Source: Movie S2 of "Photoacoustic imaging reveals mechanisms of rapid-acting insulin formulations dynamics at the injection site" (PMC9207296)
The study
The authors inject tiny volumes of dye-labelled insulin lispro into the ear skin of living, anaesthetised athymic nude mice and follow it by 3D optical-resolution photoacoustic microscopy, comparing two commercial formulations, Humalog and Lyumjev. Lyumjev contains added citrate and treprostinil.

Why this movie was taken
It shows the Lyumjev formulation in one ear (per the text, 1.2 mM, 0.10 µL). Green is insulin lispro carrying the near-infrared dye sulfo-cy7.5 (780 nm); red is blood, imaged label-free (559 nm). It is a single 3D rendering, shown face-on in the first frame and from the side in the last. Printed times run from 3 to 360 min after injection; the protocol lists scans at 3, 10, 15, 20, 25, 30, 45, 60, 90, 120, 150, 180 and 360 min, each taking about 220 s. The scanned field is about 2.75 × 4 mm by the stated step sizes; no scale value is printed in the frames supplied.

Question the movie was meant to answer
How do the amount, spread and depth of the labelled insulin, and the nearby blood vessels, change over time after injection?

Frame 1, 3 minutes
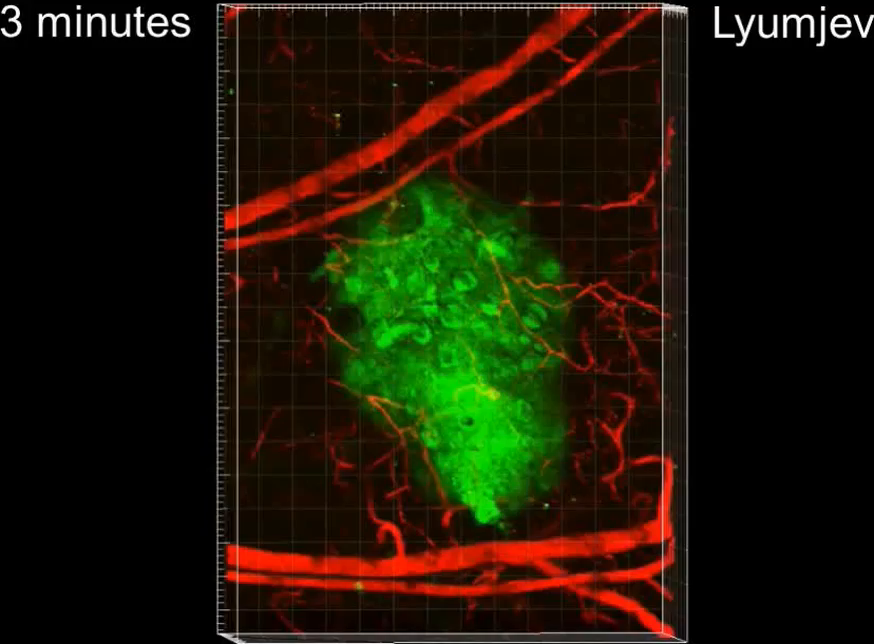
Mouse ear skin holds a thin dermis in which vessels, follicles and glands sit within a collagen and hyaluronan matrix, and lispro injected here must travel through that matrix to reach blood. Insulin hexamers generally have to break into dimers and monomers before they cross capillary walls readily, while lymphatics can carry a share of the larger species. Lyumjev's citrate is thought to raise vascular permeability, and its treprostinil to dilate local vessels. The movie tests how quickly the labelled insulin spreads and leaves, and whether the vessels change alongside it. The sulfo-cy7.5 signal reports where the dye is, not whether the insulin is hexameric or intact.

At 3 minutes the insulin forms a compact depot, roughly 1.5 by 2 mm judging from the stated field, lying between two pairs of large vessels, each probably an artery with its vein. Its densest part lies toward one end, perhaps near the needle's delivery point, so the dose has not evened out. Rings and pale-cored blobs within it suggest fluid filling around follicles or sebaceous glands. Haemoglobin outlines fine vessels crossing and bordering the depot, so blood lies close to the insulin. With no pre-injection frame, I can't say whether they are already dilated.

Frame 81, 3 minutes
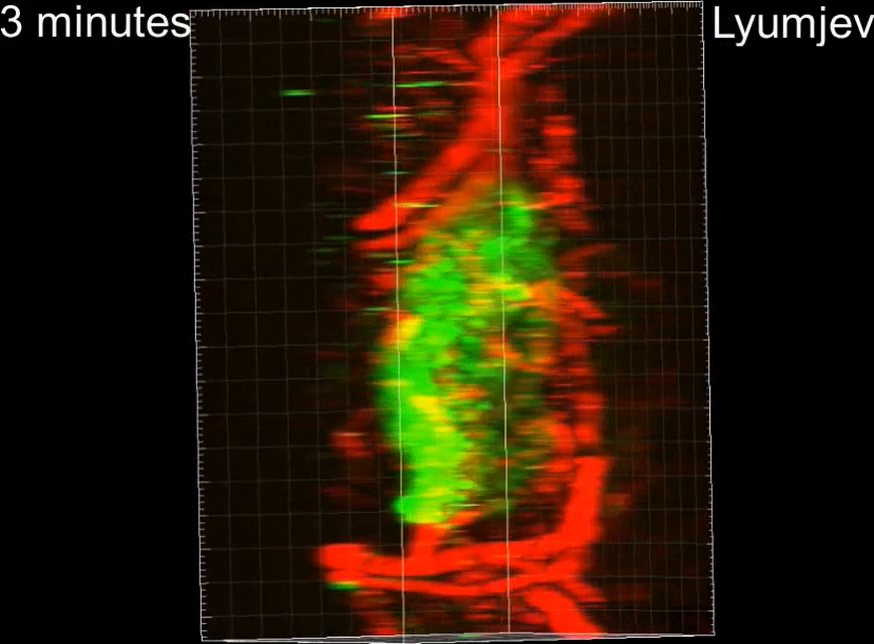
The insulin and vessels are still in their 3-minute state: the same scan is being turned toward its side, so the narrowing outline and shifting overlaps are not absorption or vessel movement. The oblique view adds depth. The depot begins to resolve into a strong band that includes the dense end, plus weaker patches at a different depth, so it is neither a round droplet nor one simple layer. Injected fluid has probably spread along planes of loose matrix more easily than across the skin: in related work mouse ears averaged only 200–250 µm thick (PMC9534965), and cartilage backs the dermis.

Fine vessels still border and intersect the depot in this view, which supports a short path from insulin to blood. Where the two signals merge, though, vessels may simply lie in front of or behind the insulin, and the stretching along depth reflects coarser resolution in that direction. The overlap therefore doesn't show insulin inside vessels, and uptake can't be judged until later scans.

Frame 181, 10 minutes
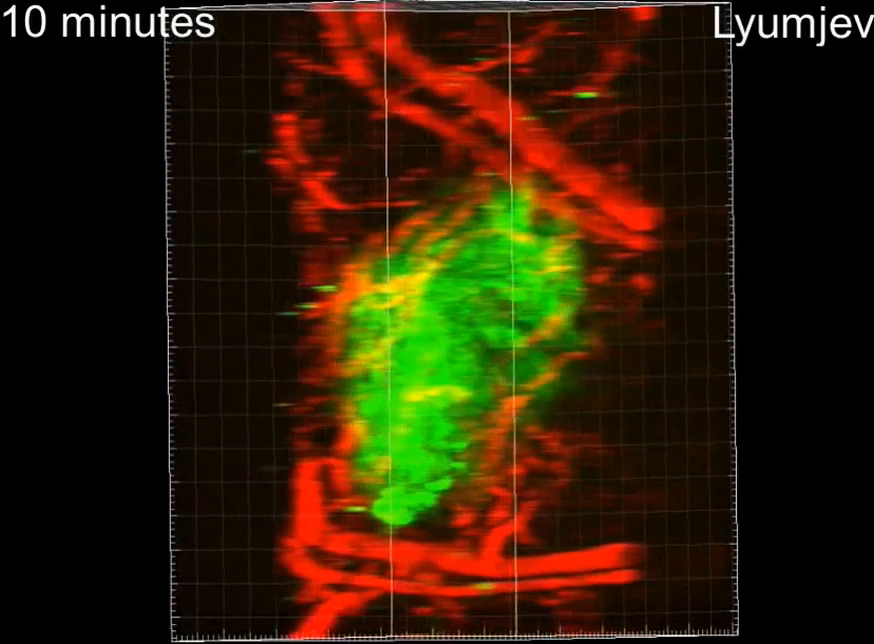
By 10 minutes the insulin has evened out inside its depot without moving past the two large vessel pairs. Edge-on views either side of the scan change show the blobs and streaks of the 3-minute scan, some of them mixed among the vessels, giving way to two smooth sheets with most blood signal between them. The weaker sheet gains strength. Both sheets were already present at 3 minutes and stand about equally far apart at 10, so the injection itself filled two planes, and diffusion or pressure has since smoothed the fluid within them.

The sheets may lie in the skin on either side of the ear cartilage. An acoustic echo could also create a second sheet, but the two have different outlines. If both are real, capillaries have insulin on two sides, shortening its route to blood.

A dense lobe protrudes from the stronger sheet, possibly marking the needle track. The scan then turns to its opposite face, so the mirrored vessels and apparent widening aren't biological. The large vessels show no convincing dilation.

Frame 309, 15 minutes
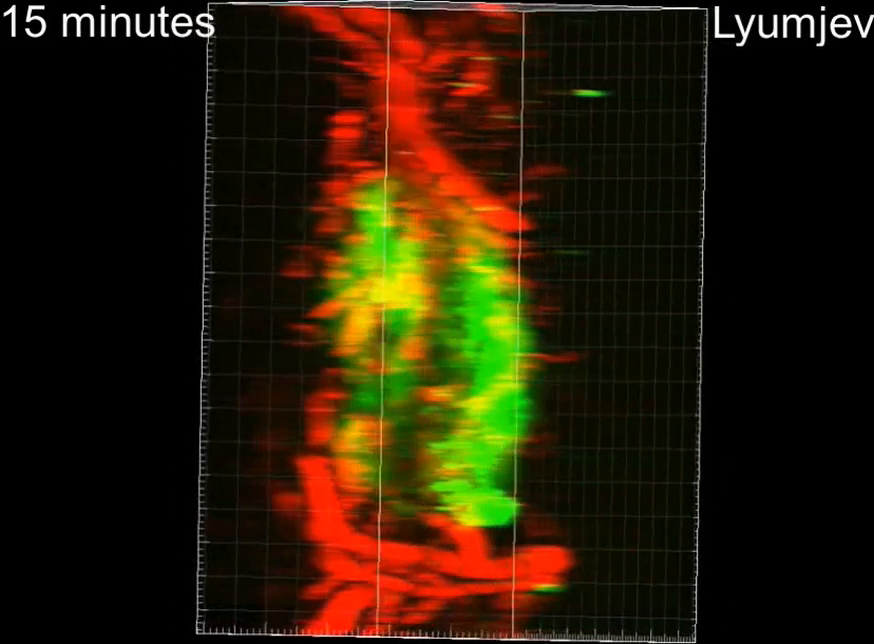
Between 10 and 15 minutes most of the visible insulin stays where it was. In matched face-on views the depot's area and strength differ by only a few percent, and its dense lobe persists, so neither bulk clearance nor wide spread is evident. Diffusion and absorption may be under way, but too slowly to show in five minutes.

The bright rings and blobs seen at 3 minutes are gone: the dye is now nearly continuous, interrupted by small round gaps that keep their places between the two scans. They are probably hair follicles or sebaceous glands that exclude the dye while fluid fills the matrix around them; related work resolved sebaceous glands inside a dye-labelled mass in the mouse ear (PMC9534965).

Fine vessels arching over the depot look more numerous and distinct than at 3 minutes, while the large vessels keep their calibre. Treprostinil is reported to dilate local vessels (PMC7698997), so small vessels may have filled, but sharper focus or thinner overlying dye could do the same. In the oblique view both insulin sheets remain, and vessels that seem to mingle with the weaker one may only overlap it in projection.

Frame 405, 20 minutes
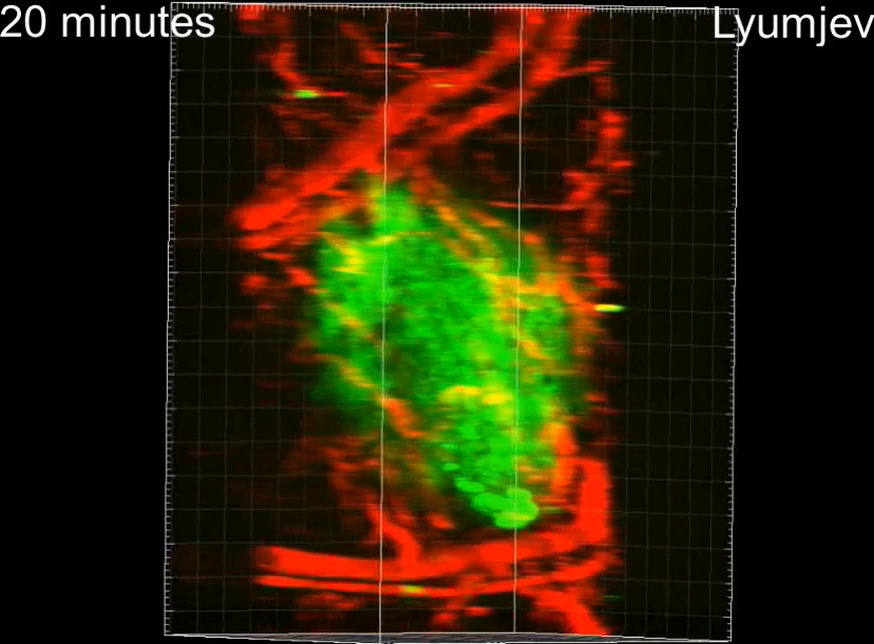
Most of the insulin is still at the injection site at 20 minutes, but the tissue holding it is starting to thicken. Edge-on views either side of the scan change put the two layers 5–10% farther apart than at 15 minutes and about 15% farther than at 3 minutes. A narrow signal-poor strip shows between the vessels and the layer without the lobe. The injected fluid was already in place at 3 minutes, so added thickness suggests early oedema. Citrate is reported to raise vascular permeability and treprostinil to dilate local vessels (PMC7698997), and either could let plasma fluid leak out; needle injury or a slight change in the ear's shape could contribute.

Neither layer shows clear loss, though the stronger one is near the display's ceiling. Much of the blood signal lies between them, so capillaries there still have insulin on both sides. Because cartilage is avascular, it can't account for the whole gap.

The dense lobe persists, with small rounded pockets trailing from it toward the vessels, probably trapped fluid along the needle path or around follicles. The large vessels show no clear dilation.

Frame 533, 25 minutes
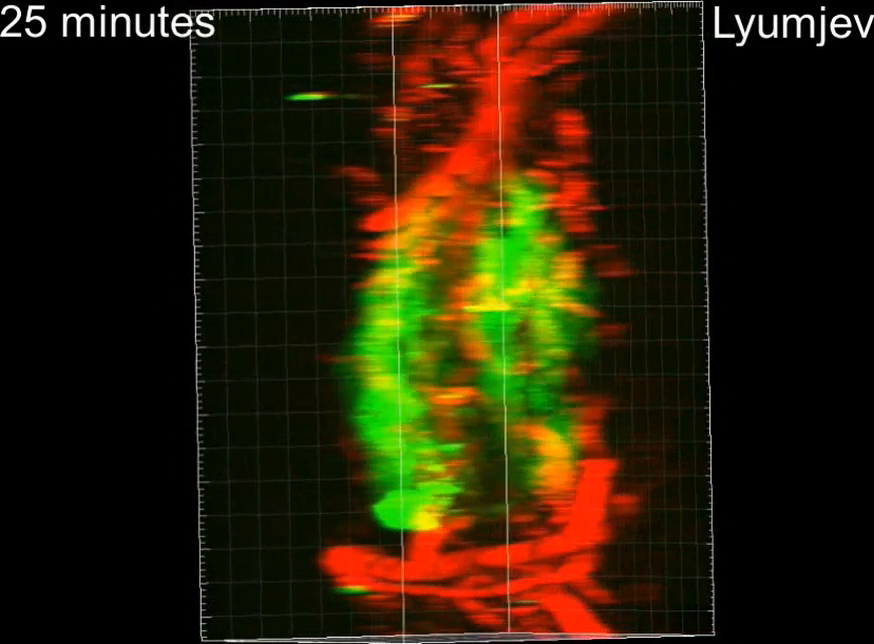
Most of the labelled insulin is still in its depot at 25 minutes, with modest outward spread behind it. Matched face-on views at 20 and 25 minutes are nearly the same, but the outline is about a tenth larger in area than at 10–15 minutes and its edges are softer, as expected if insulin diffuses or is pushed outward through the matrix. The interior is about 5% paler at 25 minutes; the vessels also look fainter in that scan, so lower detection could explain this as well as dilution or uptake. The follicle-like gaps and the notch beside the upper vessels keep their places.

The turn strengthens the case for two real insulin layers. The dense lobe travels with one sheet, while the tongue reaching toward the upper vessels travels with the other. An echo should repeat the lobe, so fluid probably entered separate tissue planes.

Several fine vessels cross the second sheet in this tilted view, but tilt prevents placing them at its depth. The lobe has grown since 3 minutes, so it may be gathering fluid. The large vessels show no clear dilation.

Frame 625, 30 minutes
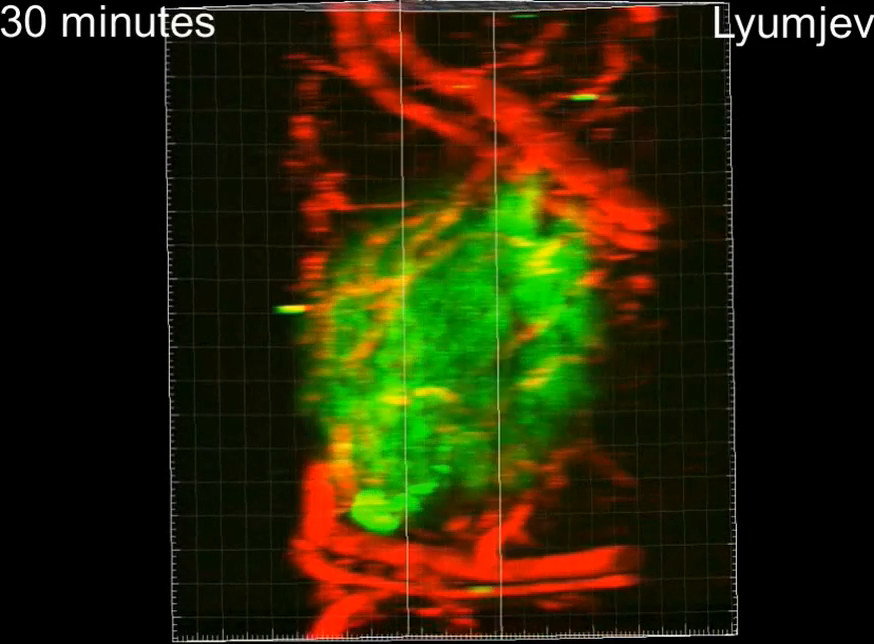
The insulin's two layers are being pushed farther apart as the tissue between them swells. Edge-on, the scan change from 25 to 30 minutes widens their separation by about 7%, to roughly a third more than at 3 minutes, while both layers keep their strength. The injected dose alone can't supply this later growth, so fluid is probably entering from leaky or dilated vessels, though injection injury could also do it. The insulin itself has neither merged across the gap nor moved past the large vessel pairs.

The fine vessels lie mostly between the layers and against the lobe-bearing one, while a signal-poor strip, possibly cartilage with oedema beside it, partly separates them from the other layer. The lobe-bearing layer may therefore have better capillary access, though vessels deeper in the ear could go undetected.

The dense lobe and its chain of small pockets persist, so this fluid is draining or mixing only slowly, probably because it is confined. The later oblique view superimposes both layers, so its smoother look doesn't show diffusion or uptake. The large vessels show no clear dilation.

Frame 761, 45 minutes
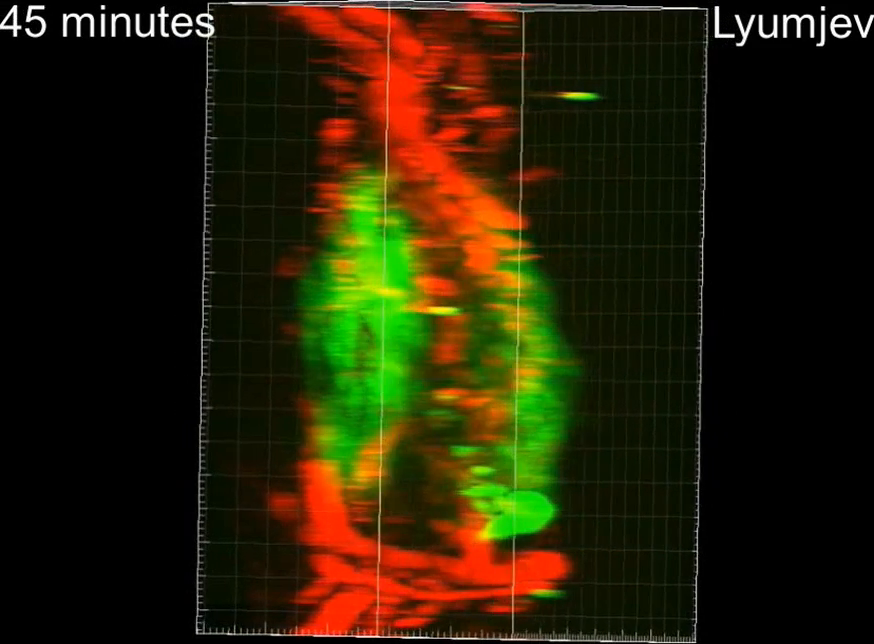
Insulin is beginning to leave part of the depot by 45 minutes. In matched face-on views either side of the 30-to-45-minute change, the outline is slightly larger, yet the dye falls by about an eighth over the middle and toward the lobe end and by only a few percent at the notched end. Lower detection could add to this, because fine vessels also fade, but should not spare one end.

The small pinhole gaps weaken while larger ones stand out. Probably the lobe-bearing layer is thinning and the follicles of the opposite layer are becoming visible through it. In the oblique view near the end of this turn, that layer is narrower and weaker than its partner, though overlying blood signal exaggerates the difference. Fine vessels lie nearest this layer, so capillary uptake is plausible; lymphatic drainage or dilution by swelling could also lower its signal.

The lobe stays intense and has become longer, as expected for confined fluid or slow leakage along the needle track. The large vessels show no clear dilation.

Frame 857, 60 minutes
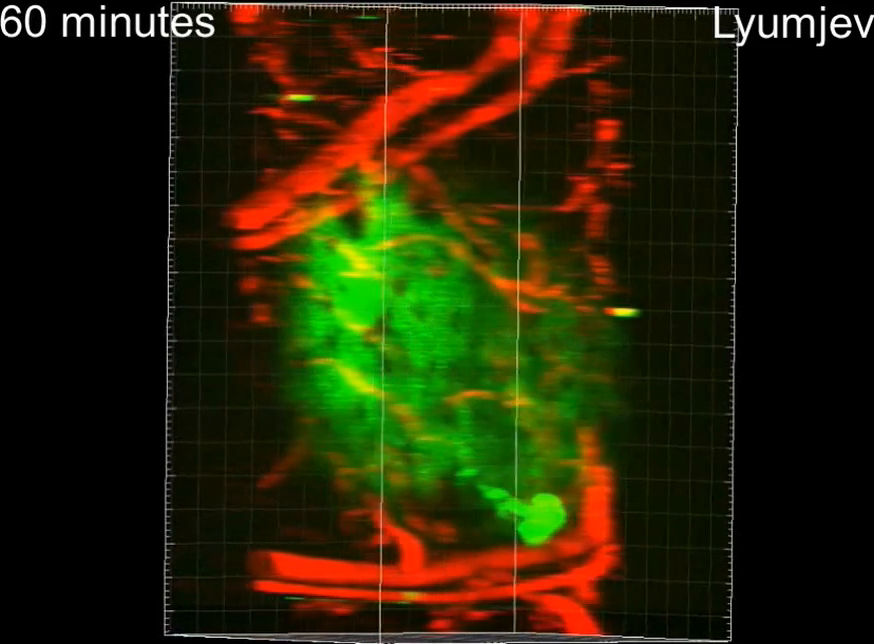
By 60 minutes the lobe-bearing layer is probably losing labelled insulin, the clearest sign of clearance so far. Truly edge-on, its signal drops by about a quarter to a third between the 45- and 60-minute scans, while the opposite layer stays a strong band. A general fall in detection or dye bleaching should dim both. Fine vessels lie against the fading layer, so capillary uptake is plausible, but lymphatic drainage or dilution within the matrix could also lower its signal.

Swelling continues: the layers are nearly 10% farther apart than at 45 minutes and about two-thirds farther than at 3 minutes, with a wide signal-poor gap between vessels and the opposite layer. This extra fluid could dilute the insulin. It also moves the fading layer through the focal range, only about 300 µm deep in a related setup (PMC9534965), so defocus may account for part of the fall.

The lobe and its pockets remain strong, probably because trapped fluid has little surface for exchange. The lobe merges with vessel signal only briefly during the turn, so that overlap isn't entry into blood. Follicle-like gaps persist, and the large vessels show no clear dilation.

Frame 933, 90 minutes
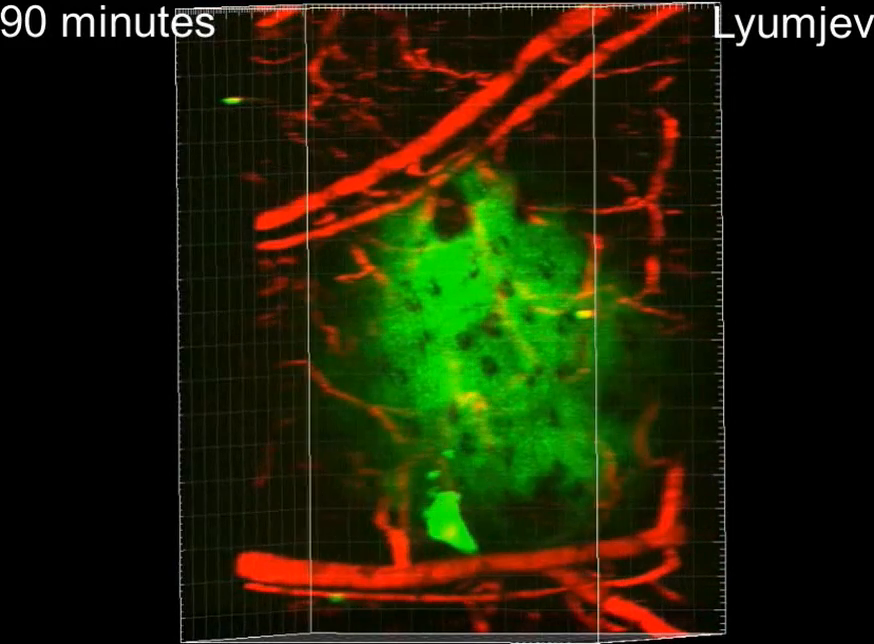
Most of the remaining insulin stays local between 60 and 90 minutes. In matched face-on views either side of the scan change the depot is equally strong, and its follicle-like gaps and notch beside the upper vessels keep their places. That favours slow exchange from insulin held in the matrix over bulk loss. The outline is about 5% larger, with fuller margins away from the notch and toward the lobe end, so dye is probably seeping outward. The lobe persists, still probably poorly exchanging fluid.

The blood supply changes more clearly. The thinner partner in both large pairs, probably the artery, narrows; the one beside the lobe loses about a quarter of its width. Fine vessels over and around the depot fade by about a third, including the one arching over it, while the wide partners change less. Waning treprostinil could let arteries constrict, and anaesthesia, ear temperature or pressure from swollen tissue could too. Focus may contribute, because swelling changes vessel depth.

Whether the lobe-bearing layer has faded further can't be tested until the 90-minute scan turns edge-on.

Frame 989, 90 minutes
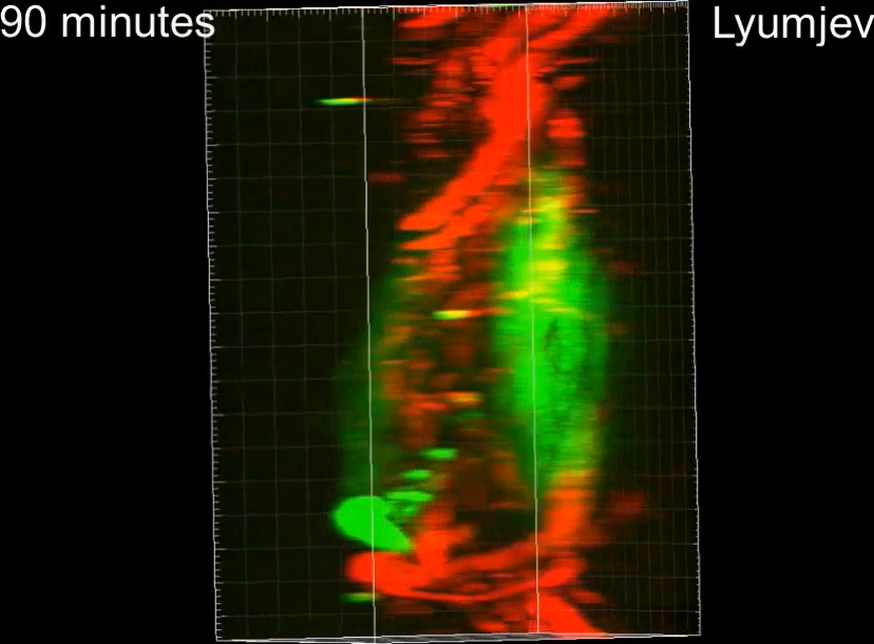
The two insulin layers are emptying unequally. As the 90-minute scan turns and its layers separate, the lobe-bearing layer is only a faint veil outside its lobe, while the opposite layer remains a strong band. This supports the selective loss I reported at 60 minutes, although focus differing with depth could still contribute now that the tissue between them has swollen. The fading reserve has probably drained first into capillaries, lymphatics or the surrounding matrix, and the signal can't tell these apart.

The follicle-like gaps and the notch turn with the strong layer. My face-on impression of a stable depot therefore mostly described that layer and missed how little remained in the other.

Some vessel signal overlaps the strong layer near its notched end, but the oblique view can't place those vessels within it. Closeness to blood may not be the only reason for unequal fading: a larger starting load or slower escape through the matrix may matter too. The lobe and its pockets persist, still consistent with confined fluid.

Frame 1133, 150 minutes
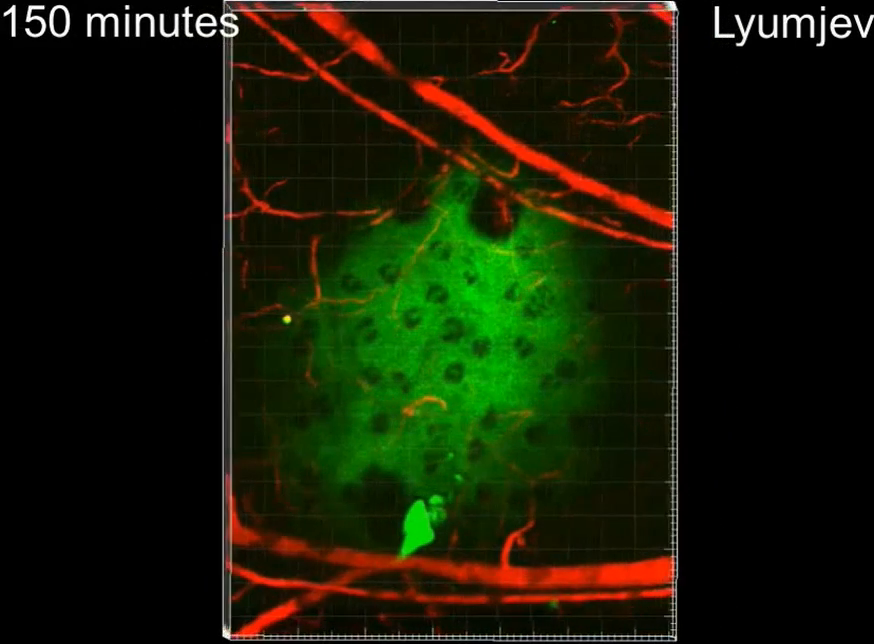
The ear's swelling has stopped growing, while the lobe-bearing layer nears empty. Edge-on views either side of the 90-to-120-minute change show the same separation, about three-quarters more than at 3 minutes, so fluid entry and drainage may now balance. That layer is barely visible outside its lobe by 120 minutes, but the opposite one remains a strong band. Most vessels lie between the layers or against the lobe-bearing one, so the emptier layer is also the one nearer blood.

Between 120 and 150 minutes the remaining depot looks about a tenth paler in matched face-on views, with nearly the same extent. This may be insulin thinning out in place through capillaries or lymphatics. However, vessels fade in the same step, the fine ones most, so a less sensitive or differently focused scan could explain both, and I wouldn't call this clearance or failing perfusion yet.

The follicle-like gaps stay sharp, so the dye still hasn't filled these structures. The lobe stays bright, still consistent with trapped fluid. The thinner large vessels remain narrower than in the first hour.

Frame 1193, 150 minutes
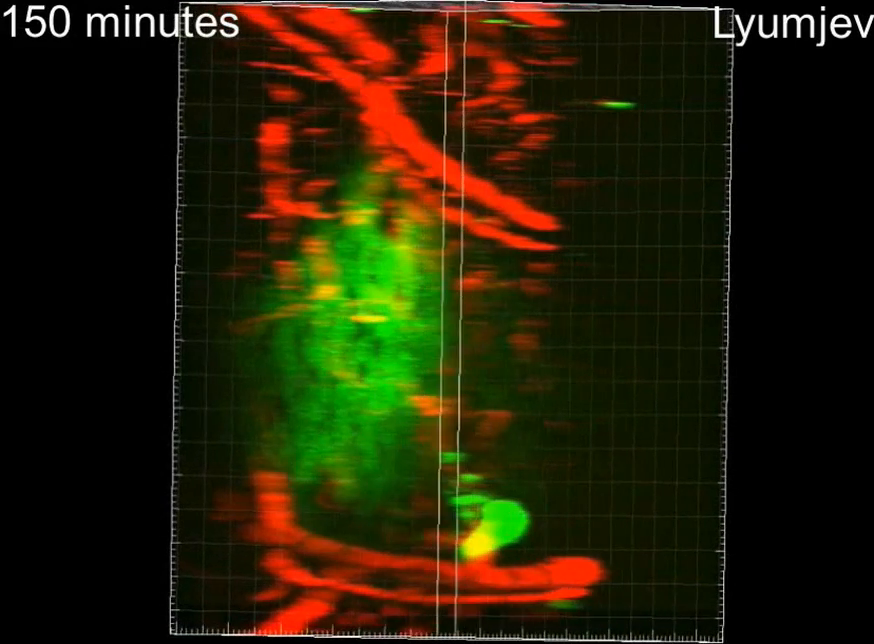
The insulin and vessels don't visibly change here: this is one 150-minute scan turning from face-on toward its side, so it adds no evidence of drainage. The surviving layer looks patchy and moderately bright from this angle, but tilt blurs the follicle-like gaps and lays vessels over the dye, so its strength can't be compared with earlier edge-on bands. A true edge-on view is needed.

The layer is uneven: the end toward the lobe is dimmer than the notched end. Local drainage may differ, although dose or layer thickness could too. No second sheet separates out clearly on the lobe's side, so that layer is nearly empty apart from the lobe and its pockets, which still look like confined fluid.

The gaps blurring together isn't dye newly filling them. The lobe's overlap with blood grows only as a nearby vessel branch moves across it, and isn't uptake. Fine vessels near the notch thicken markedly during this turn of a single scan, so vessel calibre also can't be judged from oblique views.

